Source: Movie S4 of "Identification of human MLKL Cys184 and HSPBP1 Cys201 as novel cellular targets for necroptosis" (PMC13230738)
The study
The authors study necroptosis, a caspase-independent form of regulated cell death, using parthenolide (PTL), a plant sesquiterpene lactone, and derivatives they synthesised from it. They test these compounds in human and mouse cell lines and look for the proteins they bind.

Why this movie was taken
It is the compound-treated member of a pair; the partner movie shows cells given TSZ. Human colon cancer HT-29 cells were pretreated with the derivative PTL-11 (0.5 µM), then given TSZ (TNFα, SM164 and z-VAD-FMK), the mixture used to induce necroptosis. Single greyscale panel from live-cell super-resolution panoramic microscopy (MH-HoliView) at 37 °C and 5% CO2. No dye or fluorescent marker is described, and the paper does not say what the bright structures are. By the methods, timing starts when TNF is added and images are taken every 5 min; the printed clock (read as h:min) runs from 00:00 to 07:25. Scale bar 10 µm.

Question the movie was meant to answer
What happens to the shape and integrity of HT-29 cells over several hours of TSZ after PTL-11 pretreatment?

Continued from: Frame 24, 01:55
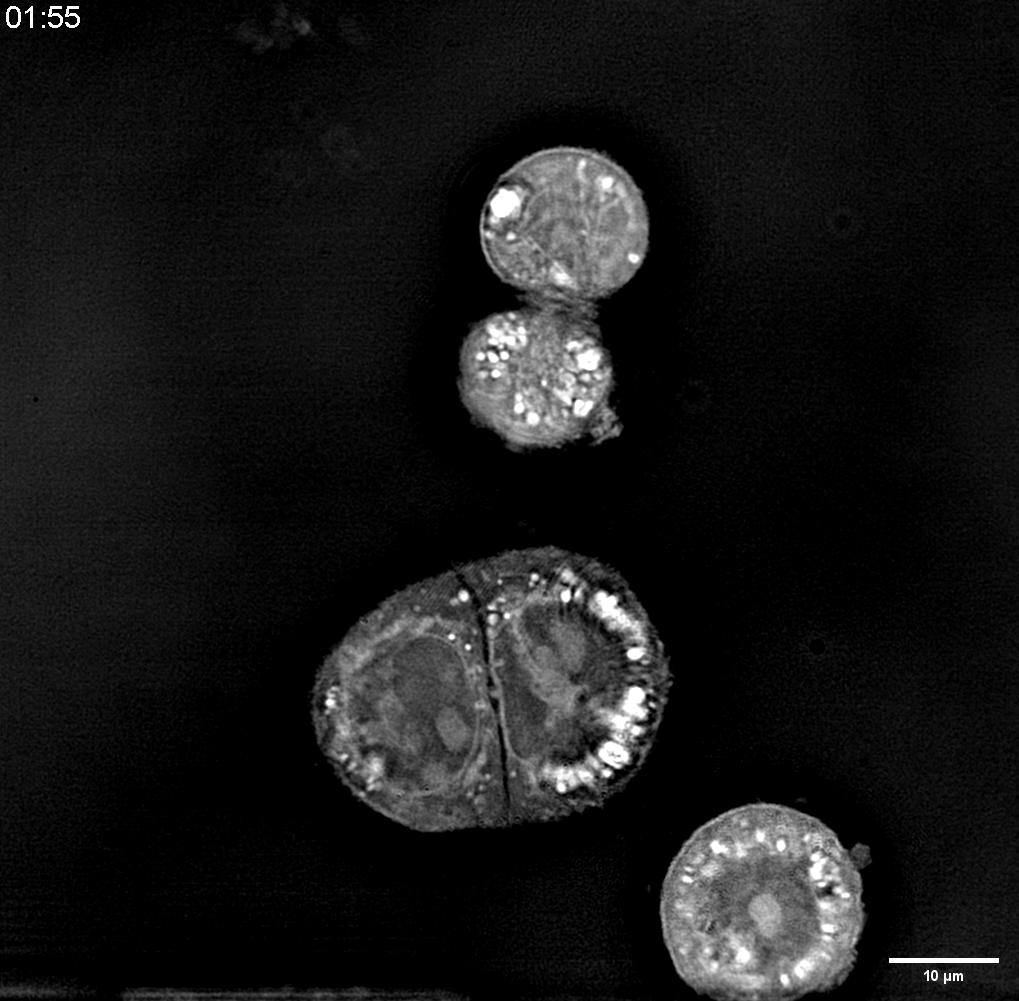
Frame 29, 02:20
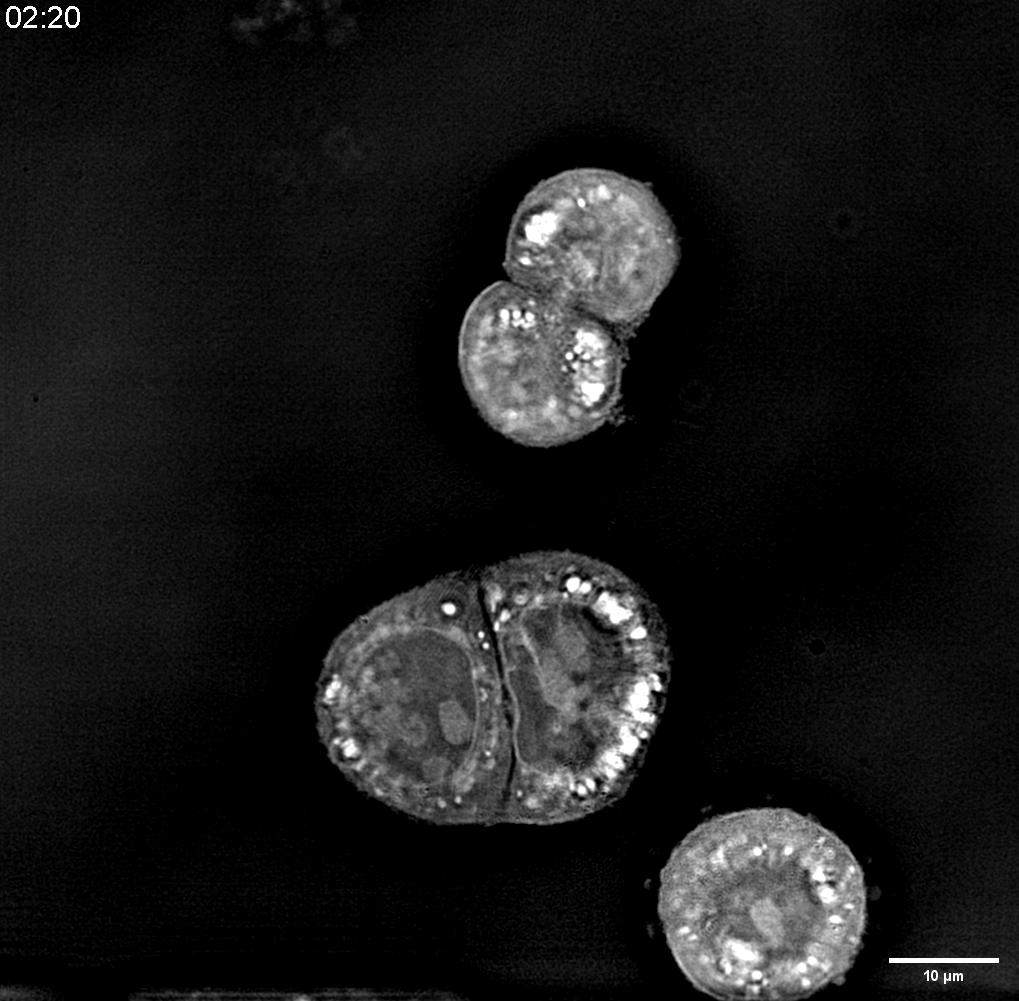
The two daughter HT-29 cells are coming back together, probably building a new cell-cell contact after division. The strand-filled gap at 01:55 closes over the next 10 to 15 minutes, and the daughters then slide so that the upper one sits obliquely against its sister by 02:20. In other epithelial cells, E-cadherin adhesion and actin remodelling join daughters this way, although tension from a remaining bridge could also draw them in. The contact now hides any midbody, so abscission stays unresolved.

The lower daughter's ragged protrusion shrinks to a remnant and its margin smooths as its profile enlarges. Its dense cytoplasm favours post-mitotic relaxation or a changed section over lytic swelling. Its droplets remain mainly in two clusters near the contact, while curved boundaries in the upper daughter, clearest around 02:05, blur again, so nuclear re-formation is still unconfirmed.

The central pair hold their contact and nuclei. The lower cell loses its side bleb by 02:00 and shows only tiny bodies at its margin by 02:20, with no sign of rupture.

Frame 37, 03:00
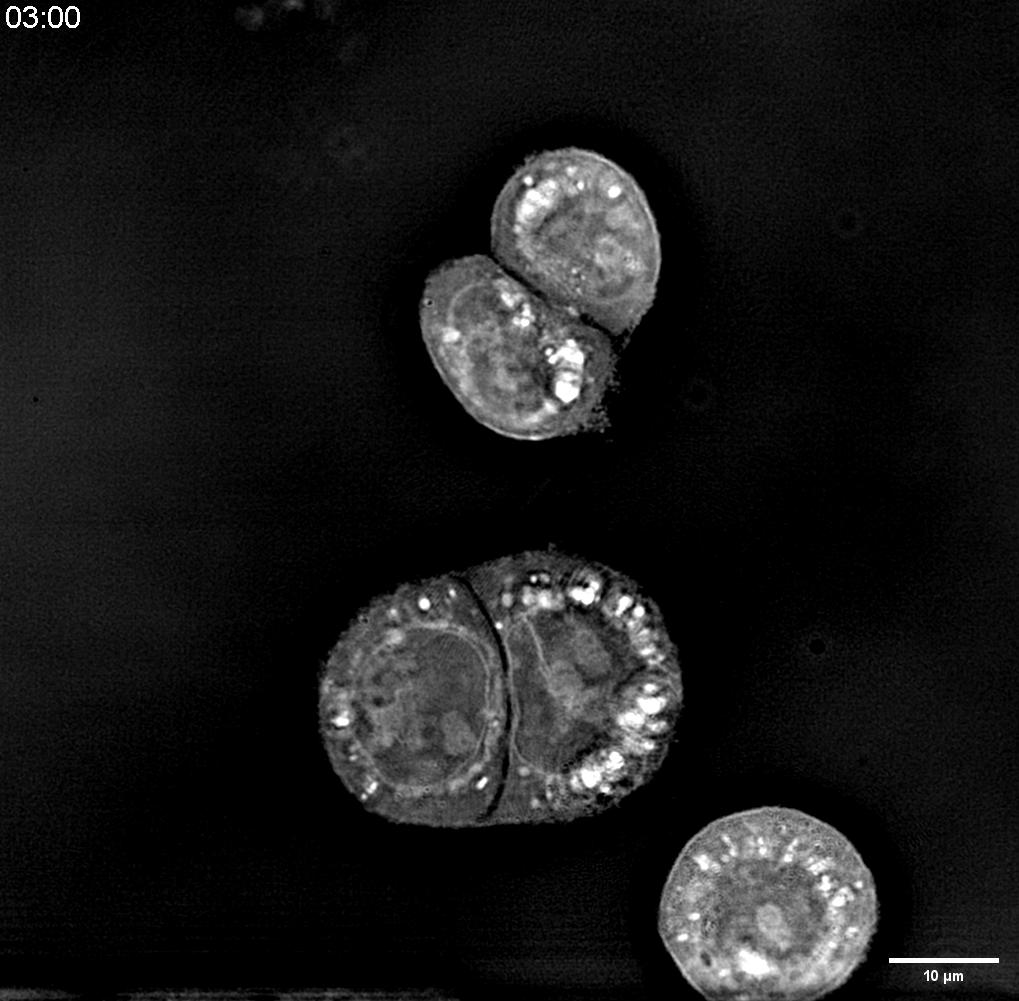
The two daughter HT-29 cells are rebuilding an epithelial pair, widening their contact as they leave mitosis. At 02:20 they meet at an oblique neck between two rounded bodies; they then flatten against each other, fastest after 02:45, and by 03:00 both are elongated along a broad, nearly straight cleft. This favours cadherin adhesion and actin remodelling over pull from a bridge alone, though abscission stays unresolved. Curved, envelope-like outlines now appear in both daughters, with organelle-poor cytoplasm outside them, so nuclear re-formation looks more likely. The lower daughter keeps a ragged fringe at its outer corner, probably protrusions or retraction fibres, with no loss of its contents.

In the central pair, the cleft bows toward the right partner from about 02:40 as the left cell rounds out, probably through a shift in cortical tension or pressure. The lower cell sheds or resorbs its marginal bodies and widens slightly but stays dense. Nothing resembles lysis at three hours. In the partner movie given TSZ without PTL-11, neighbours pull apart from about 01:00, cells begin to empty at 01:35 and about half have emptied by 02:55. The difference fits protection by PTL-11, though one field of each cannot prove it.

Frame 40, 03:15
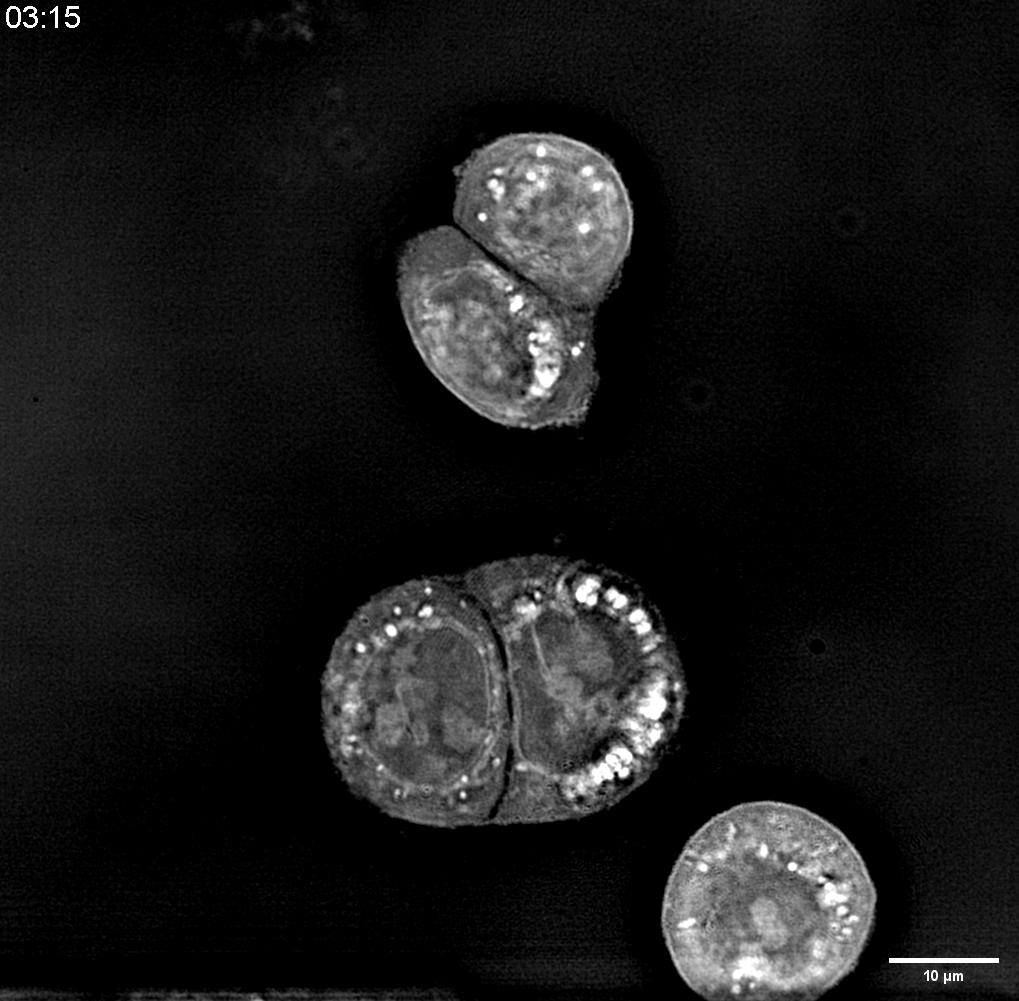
The two daughter HT-29 cells now shift together while keeping their new contact. Both move nearly 3 µm relative to the stationary central pair in 15 minutes, about half of it directly away from that pair, so stage drift cannot explain it. Organelle-poor cytoplasm with small surface bumps widens on the upper daughter's advancing side, which suggests actin-driven spreading or crawling, although passive displacement of weakly attached cells is possible. The lower daughter's ragged fringe lies at the rear and gives way to a more compact lobe by 03:10, which favours retraction fibres or remnants being drawn in.

The upper daughter's droplet mass resolves into scattered droplets by 03:15. Clustering is therefore more likely than the fusion suggested earlier, though the section may also have changed. The lower daughter keeps a curved, envelope-like boundary, but no nucleolus is certain in either.

In the central pair, the left nucleus reveals a thin folded line beside its nucleoli, possibly another envelope fold. The lower cell stays dense and closed. No cell shows lytic swelling.

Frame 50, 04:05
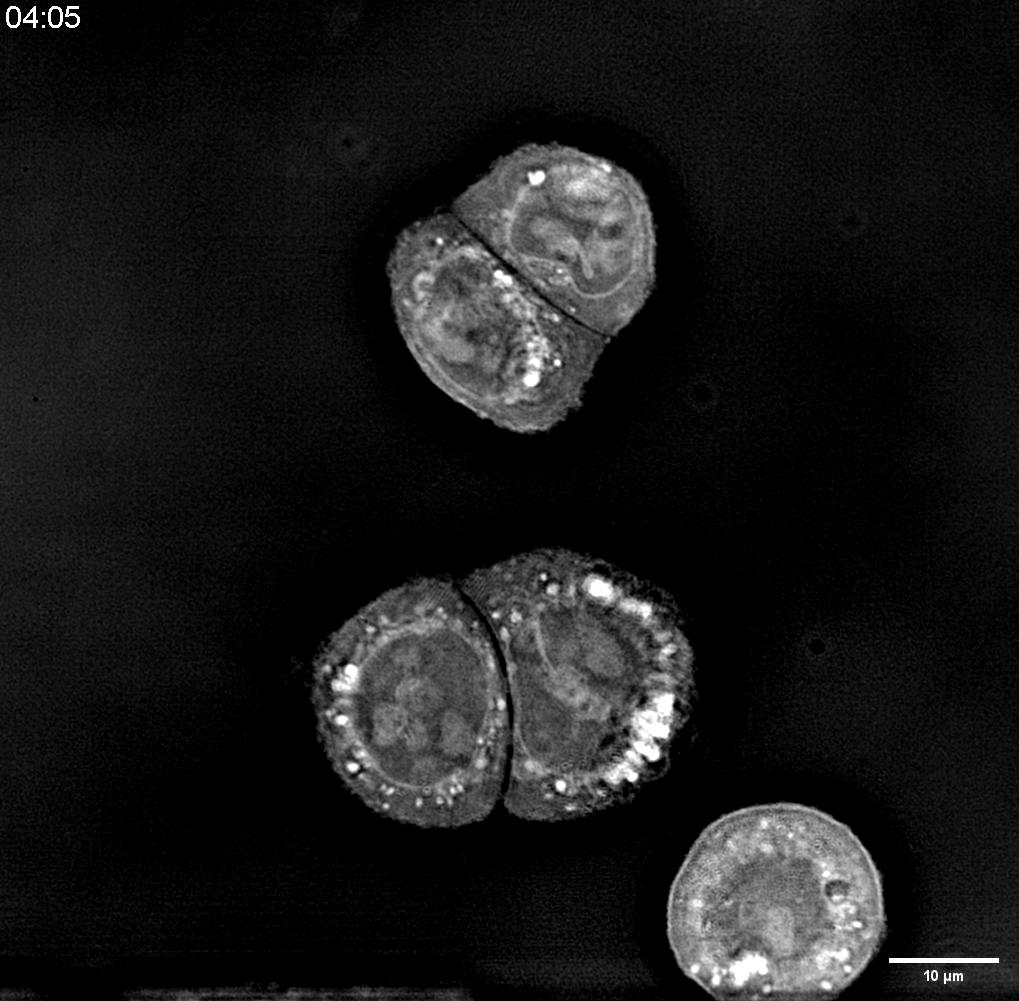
The daughter HT-29 cells are completing their return to interphase. A sharp, nearly closed envelope emerges in the upper daughter from about 03:40, enclosing irregular dense bodies that are probably re-forming nucleoli or chromatin. This makes nuclear re-formation, uncertain until now, convincing. The envelope is indented on the side facing its sister, and fine reticular material fills the hollow; it may be Golgi, ER or mitochondria gathered around the centrosome. The lower daughter's nucleus is less clearly cut by this section.

The daughters' cleft lengthens and straightens as cytoplasm fills the notch at its outer end, consistent with spreading and maturing adhesion. Their cytoplasm stays dense, so this is not lytic swelling.

The central pair stay joined, but small notches deepen at both ends of their contact, perhaps from higher cortical tension or a changed section. The lower cell forms a vacuole among its droplets that enlarges until about 03:50, then shrinks, again reversibly. At four hours no membrane has visibly failed.

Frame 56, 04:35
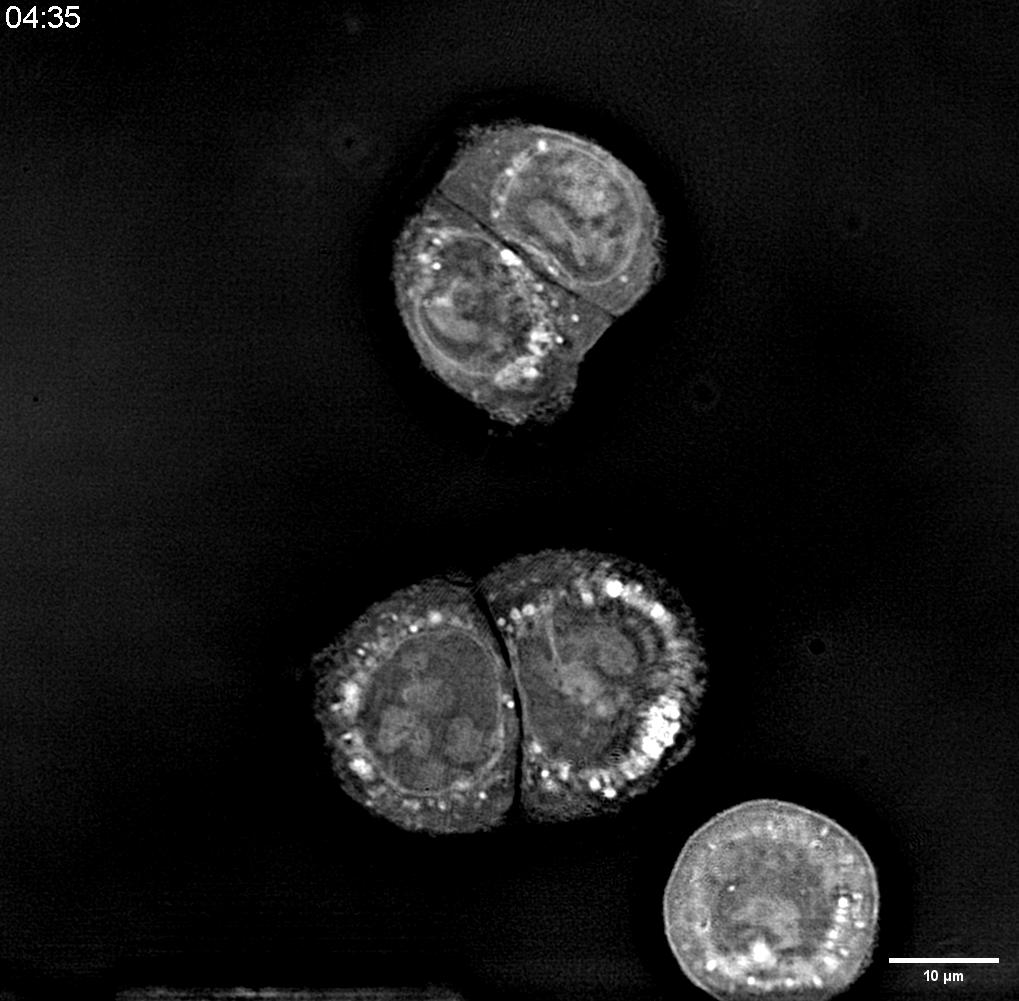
The upper daughter HT-29 cell's nucleus is rounding out toward an interphase shape. The indentation facing its sister becomes shallower through 04:25, and by 04:35 a nearly smooth envelope encloses compact, elongated bodies, probably maturing nucleoli. The reticular organelle material is squeezed into a thin strip beside the cleft. Nuclear import and chromatin decondensation probably drive this expansion, though nuclear rotation or a changed section could contribute.

The daughters' cleft shifts about 2 µm farther from the central pair, while the lower daughter's far tip barely moves. From 04:20 that tip becomes ragged, with small bodies just outside it, and the neighbouring margin turns concave, reopening the notch that had filled by 04:05. A trailing tail held by adhesions explains this better than lysis, because the cytoplasm stays dense; local blebbing or shedding remains possible.

The central pair's cleft straightens and its upper notch opens further, but they remain joined. The lower cell's vacuole disappears from view and its membrane stays closed.

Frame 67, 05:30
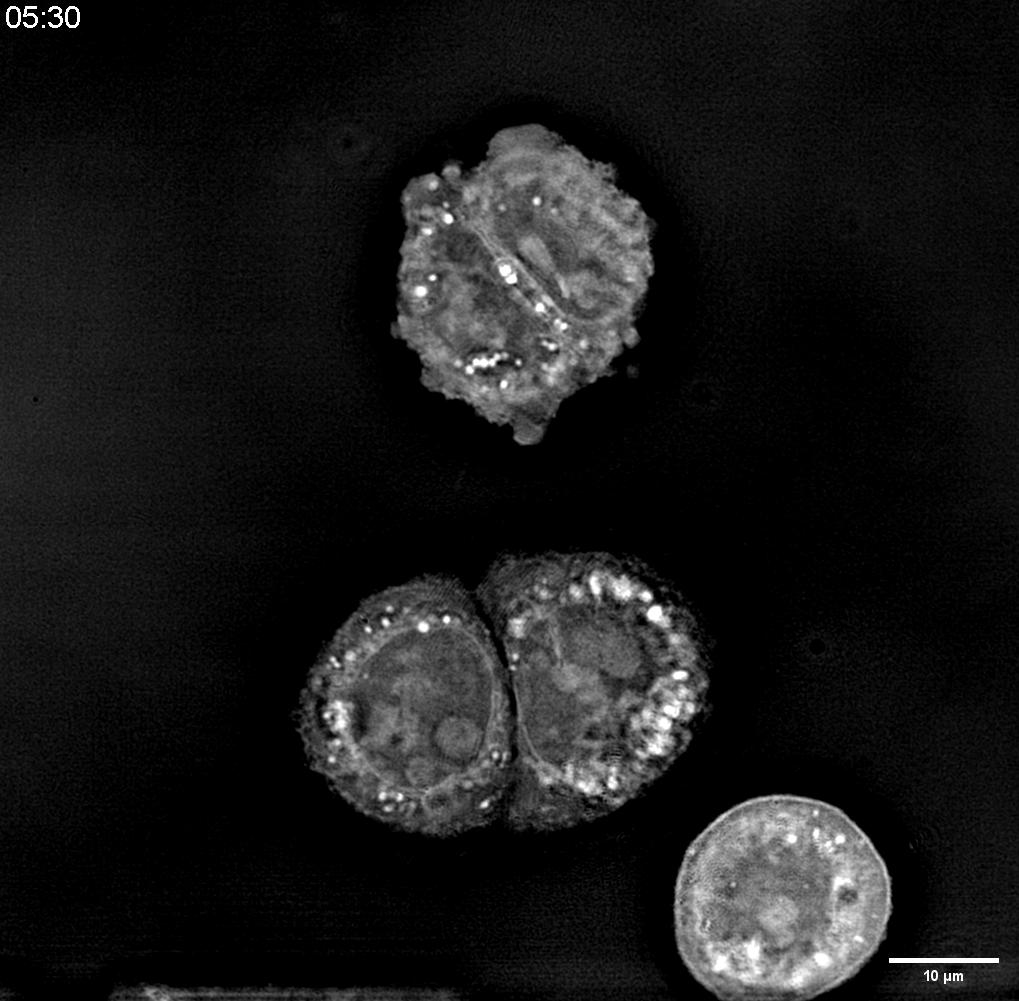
The two daughter HT-29 cells lose the visible boundary between them and then bleb together, the first change here that could be early death. The notch refills, and their cleft fades after 04:55; by 05:05 its two ends cannot be told from cytoplasm, while the central pair's cleft stays sharp. Their nuclear envelopes then face each other across a thin strip holding droplets. The daughters may be merging through a bridge that was never cut: in other cells, failed cytokinesis lets the furrow regress and leaves two nuclei in one cell, yet membranes can also persist between nuclei that look merged (PMC5823655). A tilted or tightly sealed contact would also hide the cleft.

Blebs stud the pair's outer margin by 05:20 and give way to broader lobes by 05:30, as the outer side of the upper envelope fades. Blebs need cortex detachment or strong actomyosin contraction. Early MLKL damage could cause this; caspase-driven apoptosis is less likely under z-VAD. Shared cytoplasm would explain the synchrony, as would inherited protein levels. Area and density hold, so lysis is not established and recovery remains possible.

The central pair and lower cell stay closed, the latter with a persistent vacuole among its droplets, so this is not a field-wide response or focus shift.

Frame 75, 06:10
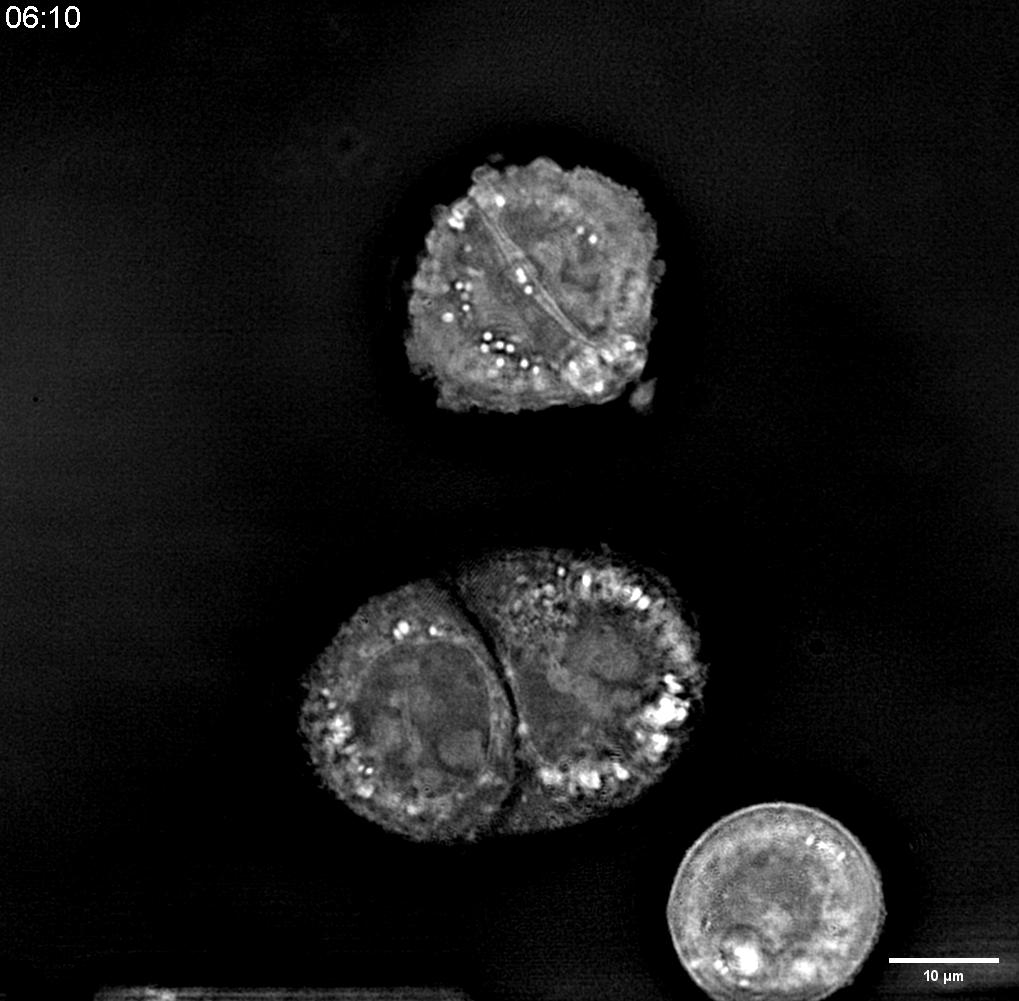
The daughter HT-29 cells survive their surface crisis without visible lysis and partly bring it under control. The broad lobes of 05:30 are mostly gone by 05:35, but small blebs keep appearing and receding through 06:05. Such turnover needs a working actomyosin cortex, so any MLKL damage is probably limited or being repaired; in other cells, ESCRT-III sheds damaged membrane (PMC5752838). Mechanical or contractile blebbing remains as plausible. By 06:10 the pair has become squarer, perhaps as adhesions pull its corners, and a small body lies just outside one end of the line between the nuclei, either shed or still attached out of plane. The pair's section shrinks from about 480 to 440 µm² and grows denser, the opposite of lytic swelling.

The upper nucleus's outline and elongated nucleolus are readable again by 05:45, so their fading at 05:30 was not nuclear breakdown. Two thin parallel lines now cross the pair with droplets between them. Because each line borders a nucleus and lipid droplets belong in cytoplasm, they are probably the facing nuclear envelopes with a strip of cytoplasm between, rather than two parted plasma membranes. This fits merging of the daughters without proving it.

In the central pair, the upper end of the cleft tilts toward the left cell, but both stay closed. The lower cell's vacuole leaves view early, and its rim remains intact.

